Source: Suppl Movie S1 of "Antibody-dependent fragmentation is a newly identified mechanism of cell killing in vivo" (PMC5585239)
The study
The authors image the exposed liver of living, anaesthetised CXCR6-GFP mice by spinning-disk confocal intravital microscopy. They ask what an anti-CXCR3 antibody (clone CXCR3-173) does to invariant natural killer T (iNKT) cells.

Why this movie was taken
It is the baseline, with no antibody treatment under test. Bright green cells are GFP-positive; the paper treats them as iNKT cells, though by its flow cytometry at least 60-80% of GFP-positive liver cells are iNKT cells. Dull green cells are hepatocytes. Blue marks the liver sinusoids (blood vessels); the paper's vessel label is Alexa Fluor 647 anti-PECAM-1, injected into the blood. Kupffer cells (magenta in other movies) are not listed for this one. Single panel, no printed clock. The caption states 4 frames per minute (15 s apart) for 30 min; the file has 115 frames, which at that rate is about 28.5 min. Scale bar 25 µm.

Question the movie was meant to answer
Where are the bright green cells in the untreated liver, and how do they behave over time?

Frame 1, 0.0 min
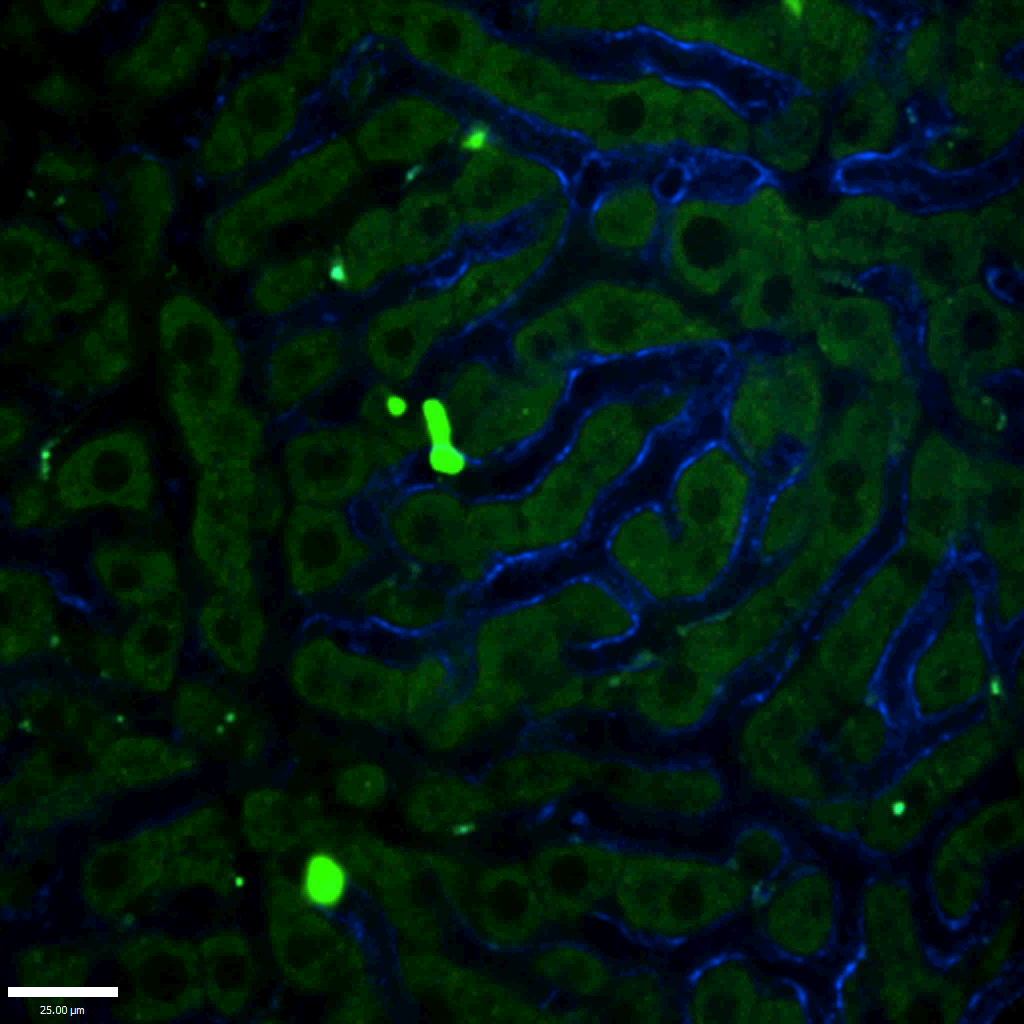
The liver here is a set of hepatocyte plates separated by sinusoids, narrow capillaries that carry slow portal and arterial blood toward the central vein. Hepatocytes show as dull polygonal cells with dark nuclei, and anti-PECAM-1 outlines the sinusoidal endothelium as paired walls around dark, blood-filled lumens. In other work, liver iNKT cells live inside these vessels and crawl along the endothelium without a directional bias, stopping when they meet their antigen or inflammatory cytokines (PMC7527534). CXCR6, whose locus drives the GFP, supports their survival there rather than their crawling, while LFA-1 and ICAM-1 hold them in the liver (PMC7527534). This recording sets the untreated baseline: whether the cells patrol or stay put, before asking what the anti-CXCR3 antibody does.

Only a few GFP-bright cells are in this plane. One is stretched to roughly 17 µm, with a narrow body and a broader end against a labelled sinusoid, a polarised shape that suits a crawling lymphocyte, although one frame cannot show movement or direction. A small bright fragment beside it may be part of the same cell or a second one cut by the optical section. Another cell, about 10 µm across, is rounded beside a faintly labelled vessel, so its intravascular position is inferred. The small dim specks are probably autofluorescent granules, not lymphocytes.

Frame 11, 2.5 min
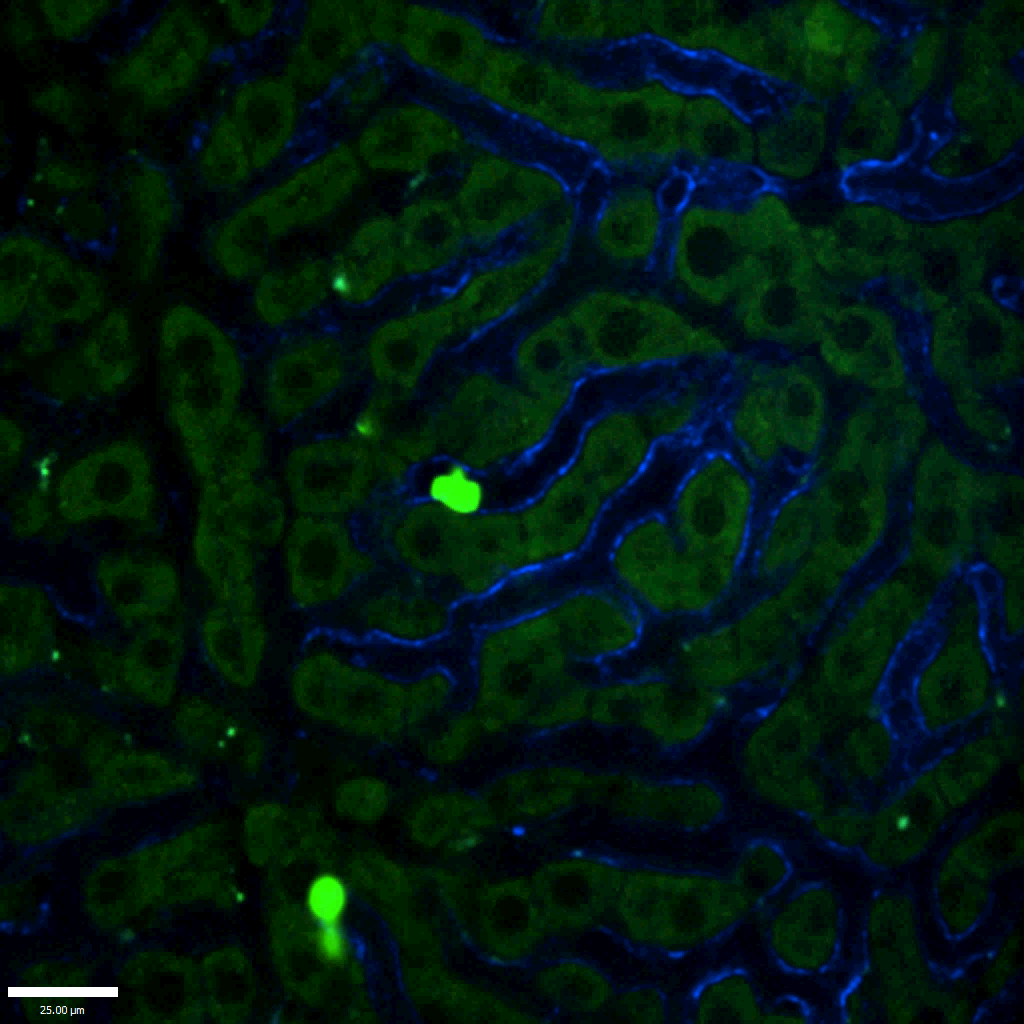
The stretched GFP-bright cell is actively crawling, so at least one cell in this untreated liver patrols. In the first minute it shortens its narrow arm while pushing a second arm along the sinusoid wall, then retracts that one too by 1.8 min and draws its body together. By 2.5 min it is compact, inside the PECAM-1-outlined sinusoid and spanning much of the lumen. After allowing for tissue drift, its centre moved about 10 µm, roughly 4 µm/min. Extending, testing and withdrawing arms suggests actin-driven crawling rather than passive carriage by blood, which would be far faster.

The small bright fragment moves away from this cell and dims, which makes it more likely to be a separate cell leaving the optical plane than part of the same one, though a depth connection remains possible.

The rounded cell barely travels but shows a dimmer extension from about 1 min, probably a protrusion or trailing part at another depth. A small bright profile by an upper sinusoid is gone within 15 s, either carried off or out of plane.

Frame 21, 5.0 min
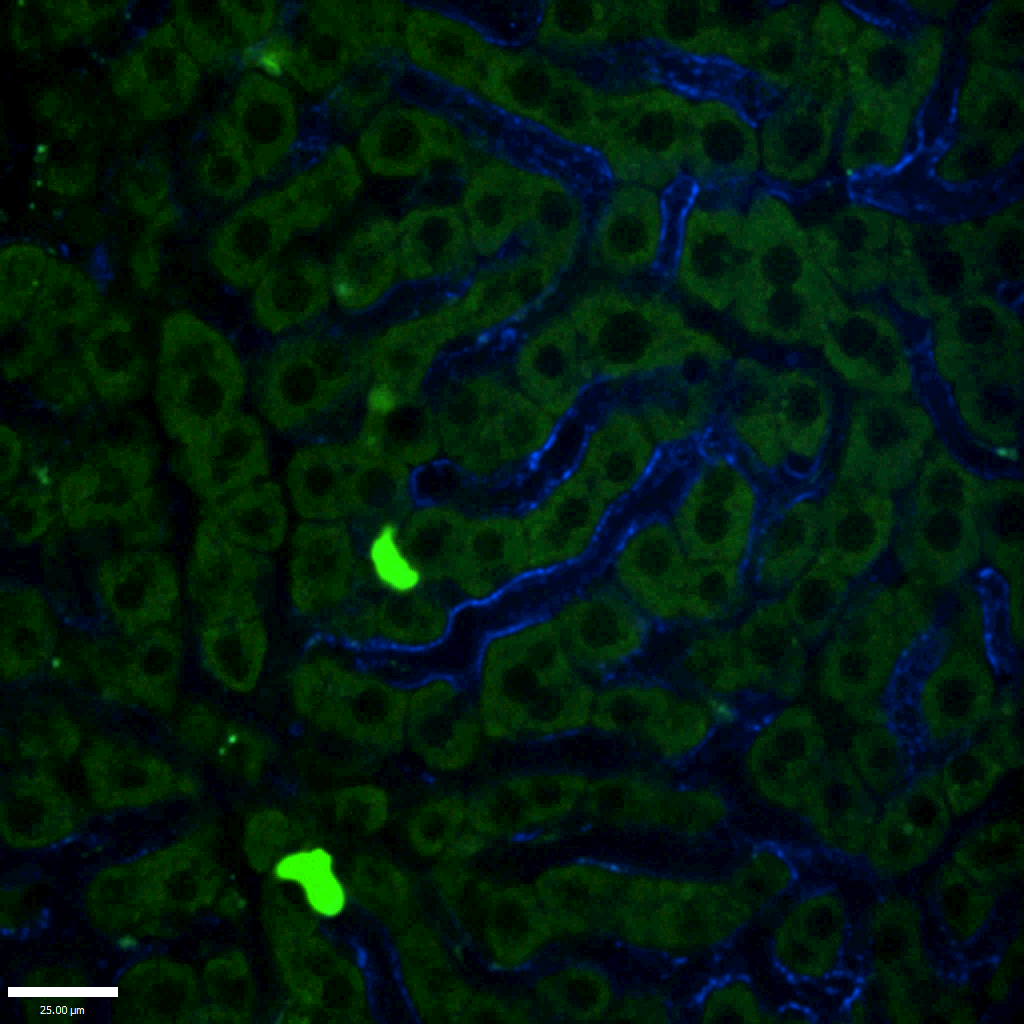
The stretched patrolling cell now speeds up and turns a corner. It stays almost still until about 3.2 min, then narrows, leaves the end of its PECAM-1-outlined sinusoid and curves around a hepatocyte plate, covering roughly 20 µm in under 2 min (about 11 µm/min). A tapered, dimmer rear trails toward the vacated lumen at 4.2-4.5 min, as expected if actin pushes the front while myosin pulls in the tail. Its new path has little PECAM-1 signal; it is probably a connecting sinusoid slightly out of plane, although exit into tissue cannot be excluded.

The rounded cell also becomes active. Its dim extension merges into the body by 3.8 min, supporting a part of the same cell, and by 5.0 min it pushes out a sideways arm with little net travel.

A round, GFP-bright profile about 7 µm wide appears in a sinusoid lumen at 3.2 min and slides about 6 µm in 15 s. By 3.8 min it is gone, but a dim round haze of similar size sits about 16 µm further on and stays there. This is probably one cell, moved by blood and then lodged deeper, though two cells are possible. Pausing and moving therefore alternate here without antibody.

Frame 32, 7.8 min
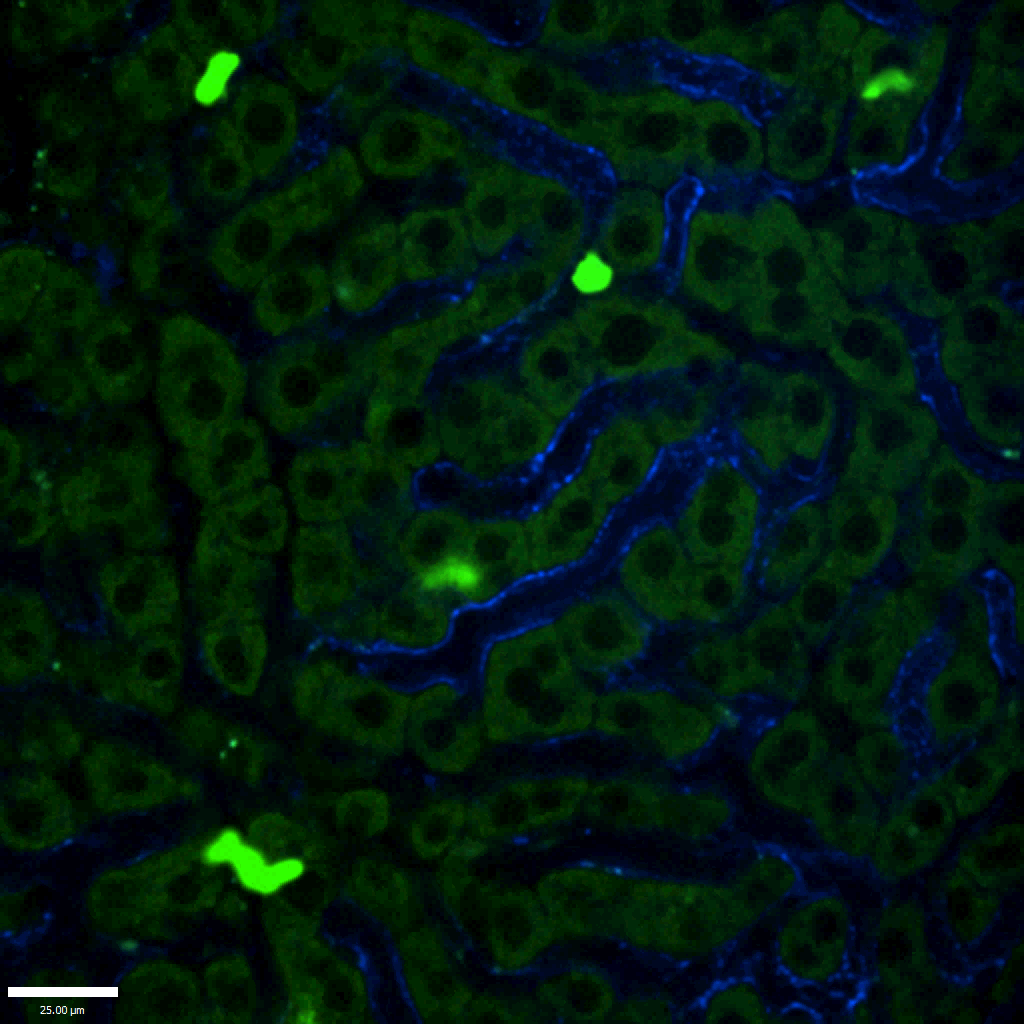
Several GFP-bright cells are now patrolling independently, so the rounded cell's earlier pause was temporary. Its sideways arm becomes the front: the rear withdraws from beside the lower sinusoid, and by 6.5 min the body is drawn into a bent, two-lobed shape, about 23 µm long by 7.8 min. Its centre advances roughly 15 µm (5-6 µm/min), probably as it squeezes around a hepatocyte within a sinusoid, although two touching cells cannot be excluded.

The cell that turned the corner crawls on and changes depth. At 6.5 min its front is blurred while its rear is still sharp; then the rear blurs too. This favours a connecting sinusoid slanting out of plane, but does not rule out exit into tissue.

Three more cells come into plane. One puts out several short arms before elongating. Another follows a sinusoid's bend at about 11 µm/min from 6.5 min, too slow for free carriage by blood. The third appears by 7.2 min. They probably crawled in from other depths, so the count in plane underestimates the resident population. The dim round haze of the probably lodged cell holds its place until 7.2 min, then smears and fades by 7.8, so its stop was not permanent either, unless it only sank deeper.

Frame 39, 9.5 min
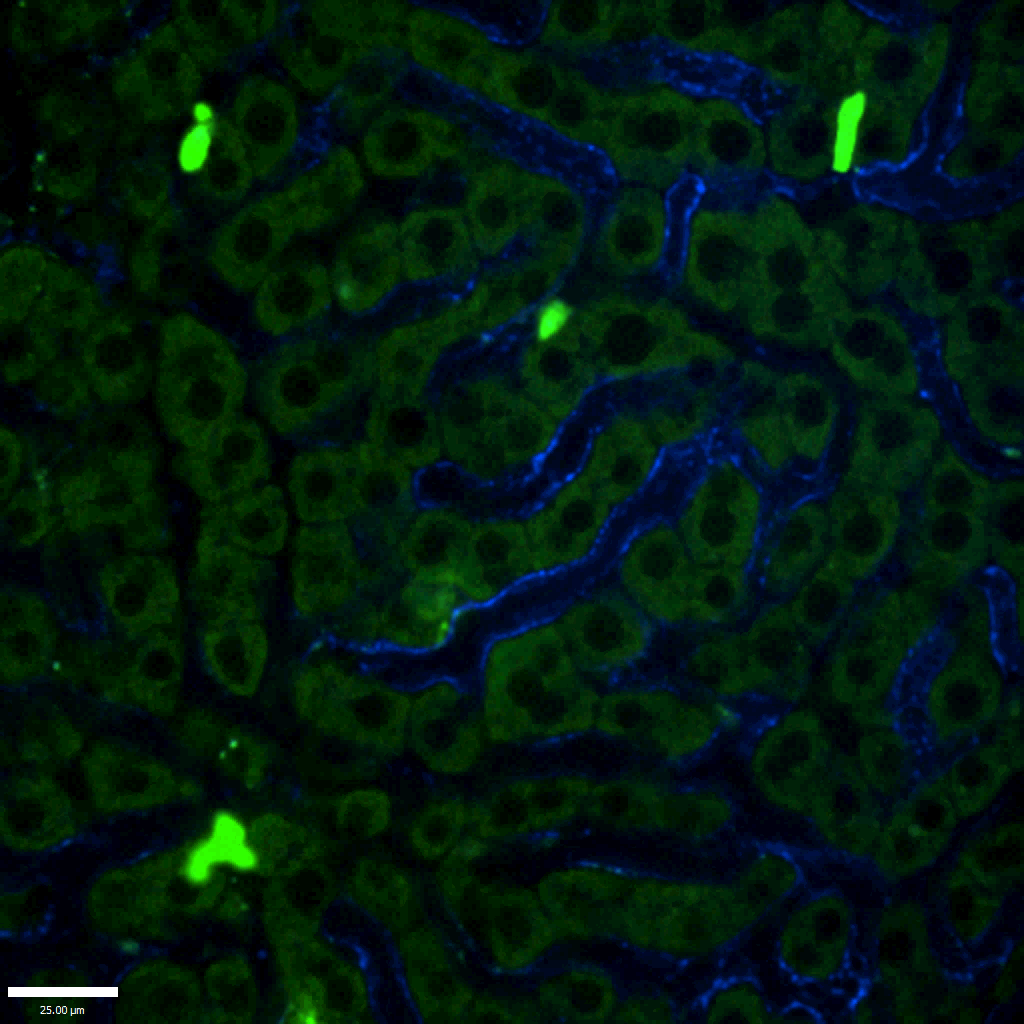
The newly arrived GFP-bright cells keep crawling, each reshaping itself to its passage. The three advance about 14-15 µm in 1.7 min (8-9 µm/min) along separate routes, which fits self-propelled patrol better than a shared tissue shift or carriage by blood. The upper-right cell comes into focus and stretches into an 18 µm rod between hepatocytes, its tip reaching a PECAM-1-labelled junction. The upper-left cell briefly extends a side arm, then moves on with a small knob trailing behind a narrow neck, probably a rear being pulled in by myosin. The central cell's profile shrinks as it advances beside a sinusoid, probably because part of it slips out of plane.

The bent lower cell reorganises: it is three-armed from about 8.0 min, then steadily withdraws one end as it pushes an arm the other way. This suggests competing fronts at a branch, although two touching cells remain possible.

The deep cell fades to haze, while a thin GFP streak appears against the nearby sinusoid wall at 9.5 min, perhaps its protrusion re-entering the plane.

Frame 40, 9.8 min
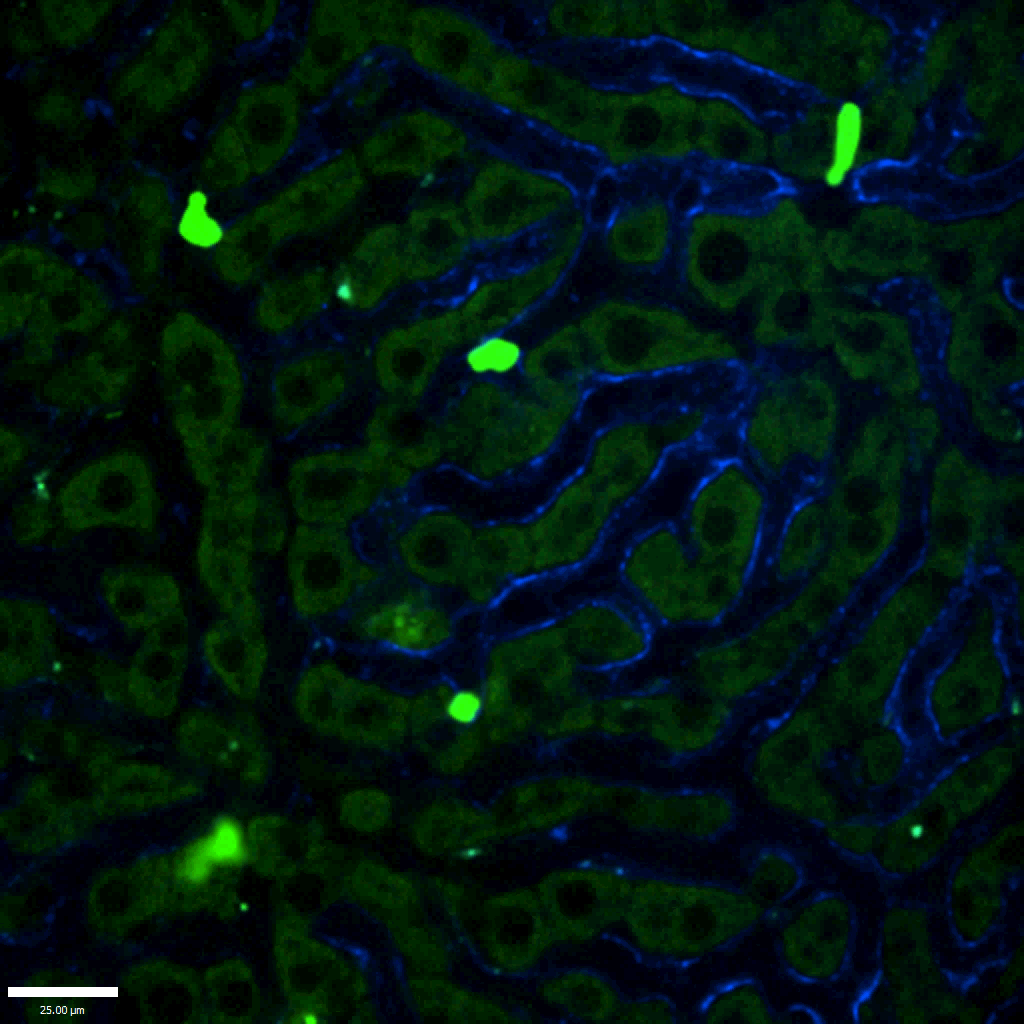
The plane of focus has probably shifted here: hepatocyte nuclei and sinusoid profiles change throughout the tissue while the vessel layout stays in register. This new section places the patrolling cells better. The central GFP-bright cell now lies against a PECAM-1-lined wall, apparently within the sinusoid, and the upper-right cell's tapered tip enters a dark gap between two labelled sinusoids, probably their junction. Both support intravascular crawling.

The upper-left and central cells sit about 19 and 16 µm further on, yet the upper-right cell has moved only 2-3 µm. If only 15 s passed, the first two would have to move at 60-75 µm/min, far above their earlier 8-9. An unrecorded pause for refocusing is more likely than a burst, so I would not calculate speeds here. The upper-left cell keeps its trailing knob, consistent with continued crawling the same way.

The three-armed cell's blurring and the appearance of a round cell, about 7 µm wide, below the middle sinusoid may largely reflect the new depth. The deep cell's haze is also about 18 µm further on, now under a hepatocyte beside the middle sinusoid. The thin GFP streak is gone; it may have been that cell's leading protrusion.

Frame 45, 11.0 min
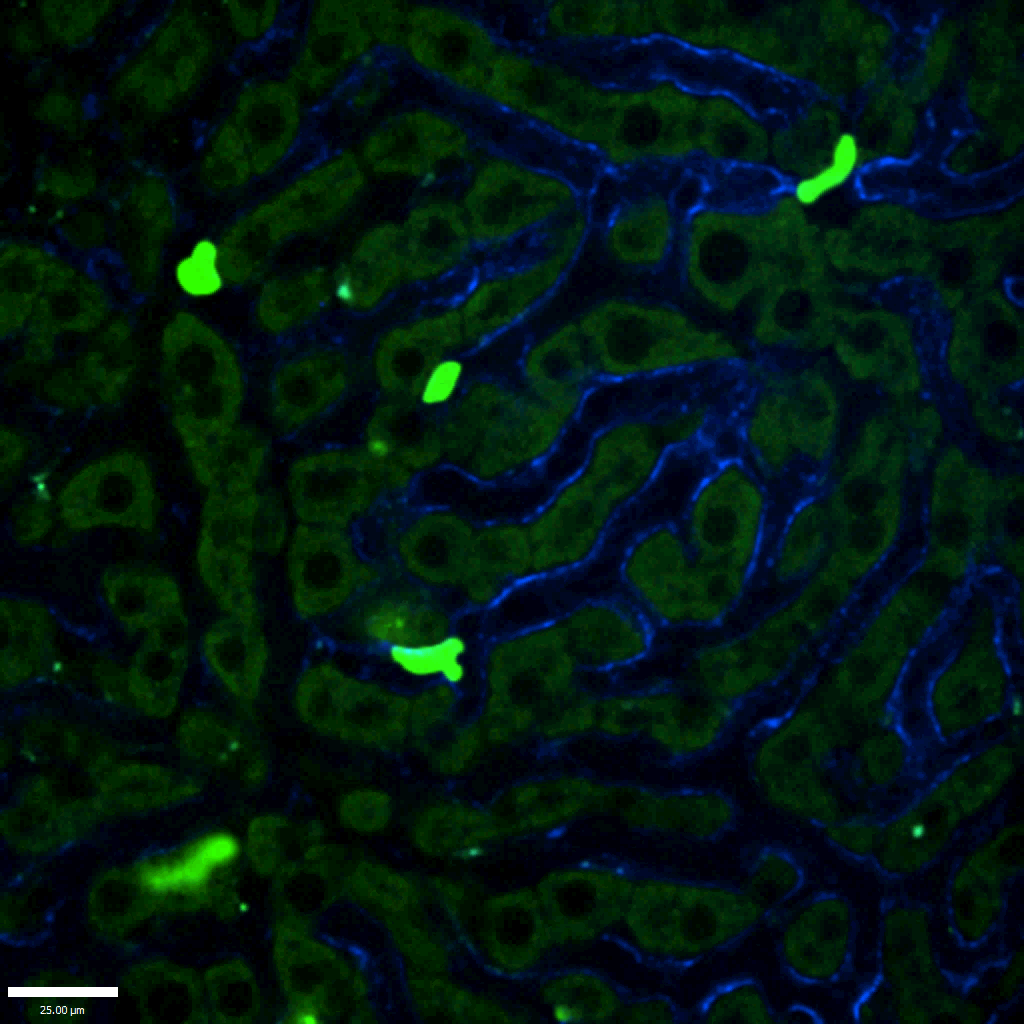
The round GFP-bright profile below the middle sinusoid proves to be part of a larger patrolling cell, most of which was out of plane. It enlarges by 10.2 min, enters the PECAM-1-outlined lumen by 10.8 min, then turns and stretches to about 16 µm along one wall. At 11.0 min two short lobes remain at the junction, perhaps a rear not yet withdrawn or a second front testing another branch. This is strong evidence for intravascular crawling.

The upper-right cell now bends its leading tip into one of the two sinusoids meeting at the junction, and its body follows at about 5-6 µm/min, so it flexes to fit the turn. With the hepatocytes steady, the upper-left and central cells move at about 9 and 11 µm/min, close to their earlier pace; this supports an unrecorded pause before 9.8 min. The central cell narrows as it leaves its labelled wall.

The lower cell lengthens to about 22 µm, extending one arm while its other end barely moves.

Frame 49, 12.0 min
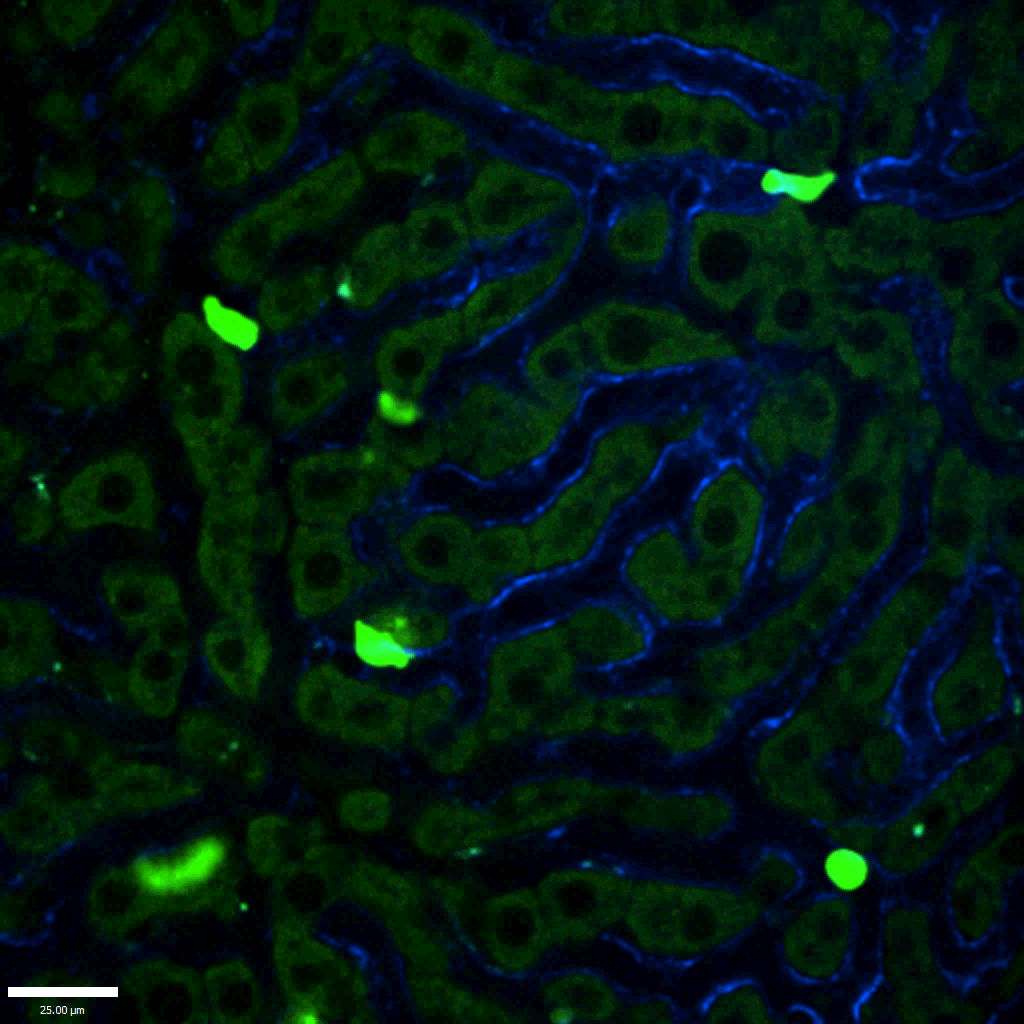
Four GFP-bright cells patrol at once, each steering through its own branch, while the bent lower cell almost stays put, so moving and lingering cells coexist without antibody. The upper-left cell is fastest, at about 14 µm/min. On meeting the tip of a hepatocyte plate at about 11.5 min it swings its front into the passage on one side, its narrow knob still trailing. The middle cell advances about 11 µm along its PECAM-1-outlined wall and draws in the two lobes left at the junction, so they were most likely its rear rather than a second front. It then broadens at the leading end, perhaps sampling another turn. The upper-right cell now has its front inside the labelled sinusoid and a tapered rear behind. The central cell blurs, probably following its vessel out of plane.

A round cell about 9 µm wide appears between 11.5 and 11.8 min at a sinusoid junction and is still there at 12.0. Its sudden, unpolarised arrival suggests blood delivery and arrest, but entry from another depth is possible.

